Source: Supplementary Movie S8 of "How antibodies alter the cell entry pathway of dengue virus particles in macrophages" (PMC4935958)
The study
The authors compare how dengue virus particles, with or without bound antibodies, enter P388D1 cells, a mouse macrophage-like line that carries Fc-gamma receptors. They use single-particle tracking, fusion assays with inhibitors or mutant proteins, and live imaging of actin.

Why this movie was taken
It belongs to the live imaging of contacts between single virus particles and the actin cytoskeleton. Living cells express eYFP-Actin (green). The virus is standard (mosquito-cell-grown) dengue virus type 2, pre-incubated with human anti-E antibody, labelled with the lipophilic dye DiD (red) and UV-inactivated. DiD is largely quenched in the virus membrane and brightens if it is diluted into a cell membrane. One focal plane, spinning disk confocal, 63x objective, 37 °C, one image every 4.5 s. The caption says 300 frames; this file has 285, about 21 min at that rate. Single panel, no printed clock or scale bar; the time of the first frame after virus addition is not stated.

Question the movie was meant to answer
How do the actin-labelled cell and nearby virus particles behave relative to each other over time?

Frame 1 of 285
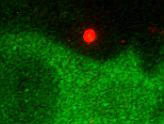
A macrophage-like P388D1 cell faces an antibody-coated dengue particle that appears to lie just outside its actin-filled edge. These cells carry Fc-gamma receptors, which bind the tails of antibodies attached to the virus. In macrophages generally, clustering of these receptors triggers signalling that makes actin polymerise beneath the membrane, pushing out ruffles or cups that draw the target in. Dengue then normally fuses from an acidified endosome. UV treatment blocks replication but should leave binding and entry testable, so the movie asks whether the cell reaches for the particle, or the particle simply arrives and is taken in.

At present the eYFP-actin is fairly evenly spread through the cytoplasm, probably a mix of monomer and fine filaments, and no cup or dense actin patch faces the virus. The dimmer region inside the cell is probably the nucleus, which excludes much of the actin. The edge curves inward opposite the particle, with a blunt protrusion to one side, and a dark gap separates the two. Thin membrane with little actin could still bridge that gap unseen. The strong DiD spot is far larger than a 50 nm virion because of optical blur, and may be an antibody-linked cluster; its brightness alone does not show fusion. Fainter spots nearby may be other particles.

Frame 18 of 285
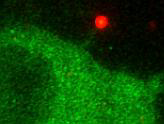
The macrophage remodels its edge while a thin actin link probably already joins it to the particle. Over about 76 s, the blunt protrusion beside the particle flattens within the first 15 to 30 s, and the margin there keeps withdrawing. Nearer the nucleus the edge becomes a convex shoulder. From within the first 20 s a very faint actin wisp runs from this shoulder toward the particle; it lengthens as the gap widens and is clearest near 72 s, when its tip meets the particle's cell-facing side. A wisp that lengthens while the cell edge and particle separate fits a filopodium or retraction fibre being drawn out, rather than a new process sent out late. Such turnover is typical of macrophage edges; nothing yet shows that the virus triggered it.

The particle shifts slowly outward and sideways, while a fainter DiD spot farther away moves much less, so stage drift alone does not explain it. A free virion would diffuse out of focus between images, so this one is probably tethered, and the wisp could be the visible part of that tether. One focal plane cannot prove membrane contact. DiD stays compact, with no sign of dye spreading into cell membrane.

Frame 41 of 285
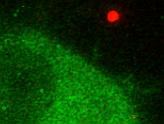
The macrophage's thin actin link to the particle thickens into a curved process, then loses the particle without drawing it in. The wisp weakens at about 18 to 27 s, but by 32 to 40 s a continuous strand again runs from the margin to the particle's cell-facing side, and by 50 s it is brighter and curved, so contact is probable. From about 55 s its tip no longer reaches the particle, although the rest brightens until about 65 s with most actin toward the base. It then fades and shortens, leaving a trace by 104 s. Actin clearing first at the tip and last at the base fits a filopodium or retraction fibre whose filaments flow rearward or disassemble after it lets go, though a process tilting through the single focal plane could look similar.

The particle stays outside and its DiD compact, so neither uptake nor fusion is evident. It does not slip out of focus when the visible strand retreats, so something else, perhaps actin-poor membrane or the substrate, may still hold it. Early on, the fainter spot shifts sideways with it, so some of that movement may be shared drift. Another process comes and goes at the far margin as the edge there withdraws, so protrusion is not confined to the side with this particle.

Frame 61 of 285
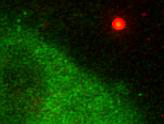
The macrophage keeps withdrawing from the particle instead of following up its earlier contact attempt. Over about 90 s the last actin trace of the thin process fades, and no replacement appears in the gap. The edge facing the particle retreats as the nuclear region shifts away too, so the cell body is probably moving or contracting, though some drift may contribute. Farther along the margin, a small actin-rich bump persists for the last 30 s, so the cell can still protrude locally, but not toward the virus.

The particle slides slowly, roughly parallel to the edge, and stays outside, still consistent with a tether. Its DiD spot looks somewhat larger and brighter, and eYFP-channel signal appears at its centre from about 45 s. That could be a little actin beneath it, but better focus or channel crosstalk could do the same, and the compact dye argues against fusion. A faint, diffuse DiD patch over the nuclear region may be another particle out of focus, inside or above the cell.

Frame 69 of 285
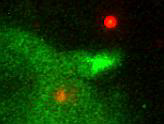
The macrophage switches abruptly from withdrawal to fast actin-driven protrusion on the side facing the particle. The edge is quiet for about 13 s and bulges faintly by 18 s. By 22 s it carries a thin actin-rich rim, by 31 s a lobe with a ring of actin around a dim centre, and by 36 s a dense, tapered actin mass. This speed and shape suggest a branched-actin (probably Arp2/3-driven) ruffle that cups, then folds or contracts; a sheet crossing the focal plane could look similar. The ring holds no DiD spot, so it has not enclosed a virus. Macrophages can ruffle without a target, but a mock-treated cell in the same study kept its edge mostly smooth, with small spikes and one small actin patch. Exposure to antibody-coated virus may therefore promote such ruffles in general, without showing that this particle set this one off.

The particle stays outside, separated by a narrower gap, and drifts slightly cellward. Its central eYFP-channel signal persists away from the ruffle, favouring crosstalk. The diffuse DiD patch, now beside the nucleus, becomes compact and brighter, probably a second particle entering focus; dequenching after fusion is possible but unproven.

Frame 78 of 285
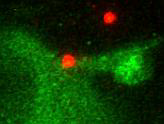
The macrophage spreads its actin mass into a broad ruffle, then remodels it into a stalked lobe, without capturing the outer particle. Within 9 s the dense mass opens into a sheet with actin along its lower rim, so its earlier compaction was transient. The sheet comes nearest the particle at about 9 to 14 s but leaves a gap, then extends sideways with a thin, filopodium-like tip. By 36 to 40 s its actin gathers in a lobe on a narrow neck, probably as branched assembly continues outward while the base thins or contracts. The outer particle barely moves, so this growth is not clearly aimed at it.

The second particle sharpens within 9 s and travels steadily from beside the nucleus to the neck's base. Surface-bound cargo usually rides actin flow inward, so this outward course suggests membrane drawn toward the protrusion, or transport in a vesicle; a particle on or above the cell's upper surface is also possible. One focal plane cannot separate these. Its DiD spot roughly triples in area by 27 s, then loses almost half of that by 40 s. Fusion would be expected to brighten the dye suddenly, and it can stay in a spot for minutes afterwards (shown with another membrane dye and related flaviviruses, PMC3764215), so compactness alone does not exclude it, but a rise and fall this quick favours focus.

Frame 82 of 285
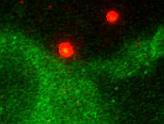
The macrophage unpacks its actin-dense lobe into a thinner sheet while the second particle moves to the cell's outer margin. Within 5 to 9 s the lobe's actin becomes a rim around a dim hollow, then fades as the sheet lengthens away from the cell body, leaving its brightest actin near the far tip by 18 s. This fits a ruffle whose dense network disassembles or spreads as assembly continues at the tip, although tilting out of focus would also dim it. The hollow again encloses no bright DiD spot, so it is not a cup around either tracked particle.

The second particle leaves the neck's base and ends mostly beyond the visible actin, moving farther than the outer particle, so drift is not enough. That weakens my vesicle suggestion and favours a surface-bound particle, probably on actin-poor membrane. Its DiD spot enlarges but stays compact, so focus remains likelier than fusion. The outer particle remains uncaptured.

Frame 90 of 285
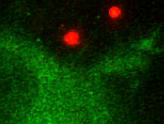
The macrophage keeps reworking its side protrusion, while the second particle ends farther from visible actin instead of being drawn in. Within 5 s the brightest actin forms a rim near the far tip. By 18 to 23 s the arm is narrow, with dense actin partway back along its lower edge and a faint veil bulging toward the outer particle. The dense band then breaks up, leaving diffuse actin and a small bright patch near the tip. This could be rearward flow followed by disassembly, but a new fold forming as the old one fades would look similar. The veil stops short of the outer particle.

The second particle moves away from the margin over the whole interval, more than the outer one, so shared drift explains only part. It probably stays tethered to actin-poor membrane or the substrate. Its central eYFP-channel signal fades by 32 s while its DiD spot, still compact, also dims and shrinks by about a fifth. Falling together fits a small focus change acting on crosstalk, without requiring loss of actin from the particle. Neither uptake nor fusion is evident.

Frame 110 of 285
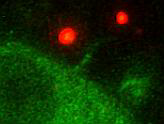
The macrophage trades its broad ruffle for a thin actin process that lies along the nearer, second particle, probably touching it, but does not pull it in. The side arm shortens within about 30 s and merges into a smooth margin by 60 s, consistent with actin disassembly and rearward flow. Meanwhile the process appears within about 30 s and lies against the particle's flank from about 36 to 60 s, then passes to one side, with denser actin near its base by 90 s. It is probably a filopodium or the edge of a thin fold.

While the process lies on its flank, the particle moves cellward more than the outer one does, then shifts back outward and sideways once it has passed. Brief traction is possible, although changing focus also blurs the spot; nothing is sustained. The particle's DiD spot enlarges by about half over the last minute, gradually and without spreading. The outer particle brightens more weakly at the same time, and the central eYFP-channel signal strengthens in both, so focus and crosstalk are likelier than fusion, which usually brightens the dye abruptly. By 90 s a curved actin patch appears beyond the margin, probably a new ruffle joined to the cell outside this plane; it encloses neither particle.

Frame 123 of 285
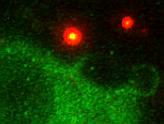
The macrophage fans the thin process into a sheet beside the second particle, then pulls it back without either virus. Within 9 to 18 s the process broadens into a faint veil reaching between the particles, favouring the thin fold in my last note over a filopodium. It narrows by 31 s, shortens with denser actin toward its base by 40 s, and is a stub by 58 s, consistent with rearward flow and disassembly.

Meanwhile the separate actin patch thickens and visibly joins the cell by 31 s, supporting a ruffle connected out of plane. By 40 s it is a thin actin rim around a dim centre, then fades. The centre is far dimmer than cytoplasm, suggesting a curled ruffle or macropinocytic cup around fluid rather than a bleb; closure is not shown, and no DiD spot lies inside.

The second particle's DiD spot and its central eYFP-channel signal brighten together until about 25 s, then level off and stay high while the sheet withdraws. The shared rise and the lack of any fall as actin leaves favour focus or crosstalk over actin recruitment. The spot remains compact, which does not by itself exclude fusion, but the rise is gradual and happens outside the visible cell. Both particles shift sideways together, probably partly drift.

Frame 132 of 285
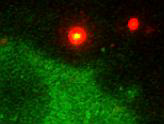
The macrophage finishes dismantling both of its recent protrusions and leaves the two particles outside. The stub beside the second particle stays short and blunt for about 18 s, then widens into the margin and becomes a smooth shoulder by 36 to 40 s, with only a faint haze of actin beyond it. The gap to the particle widens slightly. This fits actin disassembly and retraction outpacing new assembly. Meanwhile the far ring of actin dims within 9 s, shrinks inward and ends as a small tuft at the edge. No actin-coated vacuole is visible moving into the cytoplasm, so a collapsing ruffle now seems likelier than a completed macropinocytic cup, though closure out of plane is possible.

The two particles and the fainter spot beyond them shift sideways together, mostly near the end, as another faint DiD spot enters the field at the opposite margin. Drift probably explains much of this. The second particle's DiD stays compact, showing no sign of fusion.

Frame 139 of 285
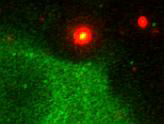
The macrophage starts advancing its margin again beside the second particle, but as a broad, low bulge rather than a ruffle or cup. By 9 s the shoulder carries a small pointed extension past the particle, leaving a shallow hollow in the edge beneath it. From about 22 s the shoulder broadens and fills much of that hollow, so the gap narrows modestly. It moves farther sideways than the particles do, so drift is not the whole cause. No dense actin rim leads the bulge, which suggests cytoplasm filling an earlier thin protrusion, or modest diffuse assembly, more than strong Fc-receptor-driven polymerisation.

Nearer the nucleus, the margin meanwhile draws back and leaves a dim actin haze, probably thin membrane or a sloping edge. The far tuft disappears within about 9 s, in keeping with ruffle collapse. Both particles slide sideways together and stay outside; the second particle's DiD remains compact, so neither uptake nor fusion is evident.

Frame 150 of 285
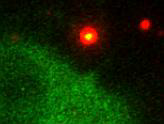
The macrophage abandons its advance and pulls the bulge back, leaving the second particle outside across a wider gap. The bulge holds for about 18 s, with a faint actin veil briefly reaching past its corner near 9 s. The corner is then lost by 27 s, leaving a slanting edge that keeps receding until about 50 s. Retreat runs against the particles' shared sideways shift, so drift cannot explain it.

Small bright actin patches gather near the retreating corner from 27 to 40 s, and a blunt stub with a shallow notch beside it stands there at the end. This fits actomyosin contraction and rearward flow compacting the old protrusion's actin, with the stub either a remnant or new assembly. It points beside the particle but does not reach it.

The second particle does not follow the edge inward, so any membrane link is not pulling it strongly. Its central eYFP-channel signal persists as the cell withdraws, again favouring crosstalk, and its DiD stays compact.

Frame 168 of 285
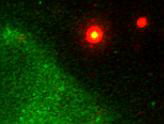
The macrophage keeps withdrawing beside the second particle while its margin nearer the nucleus advances. The blunt stub disappears within about 14 s, showing it was a remnant rather than new growth, and the edge then recedes as a smooth, steepening slope against the particles' slight outward drift. This fits continued actomyosin contraction with little new assembly there. Near the nucleus, actin extends past a faint DiD spot from about 27 s, and a brighter actin patch forms beside that spot only at the end. This could be a local ruffle, perhaps touching a particle, but overlap in one plane cannot show capture.

The second particle and the faint spot shift together, probably drift. The outer particle joins them until about 41 s, then moves toward the second one, mostly after 54 s. That independent motion argues against rigid attachment to the substrate and favours a loose tether or unseen actin-poor membrane. Both bright DiD spots stay compact, without evidence of uptake or fusion.

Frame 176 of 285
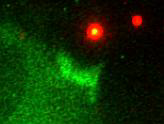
The macrophage reverses its withdrawal and throws out an actin-rich ruffle beneath the second particle, its strongest response on that side so far. The edge stays smooth for about 18 s, then a faint veil appears beyond it by 22 s. By 31 s this is an angular sheet with a denser strand, and by 36 s a thick actin band curves with its hollow toward the particle, with a thin wisp at the far corner. The dense actin comes after the sheet, suggesting rapid branched assembly followed by folding or rearward compaction. The hollow resembles an early phagocytic cup, but a gap remains. Fc-receptor signalling could act here through this particle, or through others elsewhere on the cell that keep it generally ruffling; the movie cannot separate these from spontaneous ruffling.

The second particle and faint spot shift slightly together, probably drift, while the outer particle again moves toward the second, mainly in the last 5 s, supporting a loose tether. The actin patch beside the faint spot fades within 14 s, so it was not a sustained capture. DiD stays compact.

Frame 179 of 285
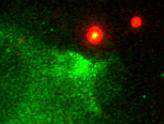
The macrophage pushes its new ruffle outward until it lies just beneath the second particle, the closest dense actin has come to it, but no contact or engulfment is visible. Within 5 s the actin band thickens and a faint veil rises from it into the hollow. By 9 s the hollow has become a convex dome, with an actin rim arching over a dimmer centre and a dense mass on the particle's side. This argues against the early phagocytic cup I considered, because the front bulges toward the particle rather than curving around it. Fast branched assembly followed by folding of the sheet would fit. By 13 s the mass has shrunk and dimmed somewhat, while a faint veil spreads sideways below the particle, so disassembly and fresh extension probably overlap.

The second particle and the faint spot move cellward together, probably drift, but the ruffle advances against that shift. The second particle's central eYFP-channel signal is already at the top of the display range before the actin nears, so it cannot report recruitment here. Its DiD stays compact without a sudden rise, giving no sign of fusion.

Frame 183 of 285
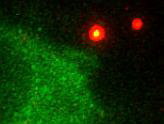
The macrophage dismantles the ruffle beneath the second particle almost as fast as it built it, then sends out a much thinner veil in the same place. By 5 s the dense actin mass has loosened and dimmed, by 9 s only a small patch remains at the corner, and by 14 s the margin is a smooth shoulder. Debranching and depolymerisation, probably cofilin-assisted, could clear a network this quickly, although a fold tilting out of the focal plane would also dim. By 18 s the faint veil reaches close under the particle while the denser cytoplasm behind it draws back, so weak protrusion continues as the main ruffle collapses. A sustained Fc-receptor cup would be expected to hold its actin around the target. This was therefore a failed capture attempt or a ruffle unrelated to the particle, and its collapse does not tell these apart.

The second particle stays outside, shifting slightly outward with the faint spot, while the outer particle again moves closer to it. The second particle's central eYFP-channel signal persists after the ruffle is gone, again favouring crosstalk, and its DiD remains compact.

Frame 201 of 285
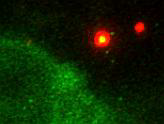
The macrophage makes its closest approach yet to the second particle, probably touching it, then withdraws without taking it in. By 14 s a thin actin strand reaches beneath the particle, and by 27 s a second strand rises on the opposite side of the hollow. By 40 s a faint sheet meets the particle's cell-facing flank, where eYFP signal overlaps the DiD halo. Paired arms could be an early cup or the brighter edges of one thin ruffle, and overlap in one plane cannot prove membrane contact.

By 54 s the sheet is a blunt lobe clear of the particle, and by 81 s it is a dense actin patch at a receding edge, consistent with rearward flow and contraction. The particle does not follow: it keeps its place relative to the faint spot near the nucleus while the margin retreats past that spot, so both are probably held on the substrate and share only drift. Fc-receptor bonds may have been too few or too weakly coupled to actin to pull it off; with antibody-coated beads, engulfment attempts on sparsely clustered ligands more often stall or retract (PMC8175083). Its DiD stays compact without a sudden rise, showing no sign of fusion.

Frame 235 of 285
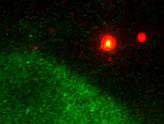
The macrophage goes quiet for about 80 s on the side facing the virus, then begins to send out a thin process toward the second particle again. The dense actin patch left by the last retraction mostly disperses within 27 to 40 s. The shallow hollow then visible beneath the second particle fills slowly, leaving a nearly straight, sloping margin. This fits disassembly of the old network followed by low, diffuse assembly or cytoplasm flowing in. From about 80 to 100 s a short actin spike stands on this margin, and by 125 to 150 s a faint strand points toward the particle without visibly reaching it. A bright actin structure also shows briefly at the far margin at about 45 to 75 s, so actin stays active away from the particles. The margin near the nucleus draws back farther than the shared drift, placing the faint spot just beyond it.

From about 76 s a dim pocket bordered by slightly denser actin lies behind the margin. It may be a vacuole or uneven cytoplasm, but holds no bright DiD spot.

The second particle keeps its place relative to the faint spot, so its movement is probably drift. The outer one slides closer to it, mostly by 76 s, again suggesting a loose tether. Both stay outside with compact DiD, showing neither uptake nor fusion.

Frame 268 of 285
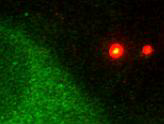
The macrophage keeps a thin actin process out toward the particles for almost the whole interval, its most lasting contact attempt, but captures neither. The process stands clearly from the margin by 9 s. It brightens, thins and shifts along the edge, but is nearly continuous for about 2.5 min, barely traceable at its faintest. From about 65 s its thin end curves past the second particle to the outer one, and it meets or nearly meets that particle at about 68 to 75 s, 117 s and at the end. This fits a thin fold or filopodium that keeps renewing its actin, perhaps held at its tip by the outer particle, though overlap in one plane cannot prove attachment.

The sloping margin below withdraws while the edge nearer the nucleus advances against the particles' mostly cellward drift, so the cell is probably shifting or turning. That edge covers the faint DiD spot from about 72 s. The spot dims but remains detectable and keeps its place relative to the second particle, so the cell has probably spread over or under it rather than taken it in.

The outer particle swings level with the second, again suggesting a loose tether, of which this process could be the visible part. Both bright DiD spots stay compact and outside, without evidence of fusion.

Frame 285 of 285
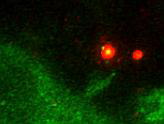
The macrophage ends the movie still probing near the particles without capturing either. The faint process left from before brightens from about 9 s and by 27 to 40 s forms a straight actin strand whose thin end points to the outer particle's cell-facing side, meeting or nearly meeting it. It then fades toward its tip, broadens and ends shorter, consistent with a filopodium or thin fold whose actin flows rearward or disassembles. The outer particle is not drawn in along it, and one plane cannot prove contact.

From about 50 to 60 s a separate bright actin structure appears below the outer particle, and by 68 to 76 s it curves around a dimmer centre. It is probably a large ruffle connected out of plane, though a neighbouring cell's edge is possible; no bright DiD spot lies inside.

The margin near the nucleus retreats beyond the particles' mostly shared cellward shift, so earlier spreading there reverses. The faint DiD spot comes clear of it again, still in place relative to the second particle, so it was covered rather than taken up. Both bright particles remain outside with compact DiD. Across the movie, the cell repeatedly reaches toward particles that stay put, but local triggering by the virus, uptake and fusion are not demonstrated.

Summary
Antibody-coated dengue can bind Fc-gamma receptors on macrophages, and in macrophages generally, receptor clustering drives actin assembly that can engulf a target. Here the macrophage repeatedly extended and dismantled actin near two DiD-bright particles but visibly captured neither. A thin actin link probably joined it to the first, outer particle from the first 20 s, was drawn out as the gap widened, and let go at about 2.2 min. From about 5 to 7 min, a fast, probably branched-actin ruffle opened, curled and lengthened, while a second particle moved from the nuclear region to outside the visible actin. A thin fold lay along that particle near 7.3 min, fanned out and withdrew by about 9 min. At about 13 min, dense actin domed beneath it within seconds and collapsed by 13.6 min. Thin strands and a fainter sheet probably touched it near 14.3 min, then retracted. The facing edge was quiet from about 15 to 16.4 min; a spike and faint strand followed, and from about 17.7 min to the end, at 21 min, a thin process stayed out almost continuously, its tip often at or near the outer particle. DiD stayed compact. Compactness alone does not exclude fusion, but the one large brightening, from about 7 to 8.5 min, was gradual, occurred outside the cell and was accompanied by changes in the outer particle, so focus is likelier.

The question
The movie answers this partly. The cell's actin edge is the more active partner: it extends and withdraws within tens of seconds. After about 9.5 min the second particle barely moves relative to a fainter DiD spot, so it is probably held on the substrate and shares only drift, while the outer particle slides closer to it, as if loosely tethered. Protrusions met or nearly met a particle around frames 3 to 29, 96 to 103, 184 to 194 and 250 to 281; dense actin lay just beneath the second particle at frame 179, and the sheet overlapped its halo near frame 192. None held or pulled in a particle, and both were outside at frame 285. By contrast, in the companion Movie S7 a ruffle tip meets a particle that reaches the cell body about 27 s later, so this movie is best read as repeated failed attempts, as the authors' legend does. Large ruffles were absent from the mock-treated cell of Movie S4, which showed small spikes and one small actin patch, and frequent in cells given antibody-coated dengue (Movie S2). That favours virus and antibody promoting ruffling generally, but these are single movies. Whether each protrusion was triggered or aimed by the nearby particle is not shown, because ruffles also formed elsewhere (frames 78 and 110 to 132). One focal plane cannot prove contact.

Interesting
1. The second particle moved outward from the nuclear region (frames 68 to 90). It could have come off the cell's surface or been expelled from a vesicle. The displacement is certain, its mechanism is not. Z-stacks with a membrane marker, plus a probe reaching only extracellular antibody, would separate these.

2. Probable contact near 14.3 min ended without traction on the particle. It may have been held by the substrate, or too few clustered receptors were engaged: with antibody-coated beads, sparser ligand clusters lead to more stalled or retracted attempts (PMC8175083). I am moderately sure about the contact. Varying antibody density, blocking Fc receptors and imaging a Syk reporter would test it, with uncoated virus as a control.

3. Thin processes lasted far longer than ruffles: about 2 min at the start and over 3 min at the end, both leading to the outer particle, while dense ruffles came and went within about a minute. They may be tethers held at the particle, but attachment is not proven. A membrane marker with volumetric imaging, or pulling the particle with an optical trap, would test this.

4. Actin repeatedly formed rims around dim centres without virus (about 5.2, 8.8 and 21 min). These may be curled ruffles or macropinocytic cups. The rims are clear, closure is not shown, and the last could belong to a neighbouring cell. Fluorescent dextran with fast volumetric imaging would show whether they seal, and Arp2/3 inhibition would test their assembly.

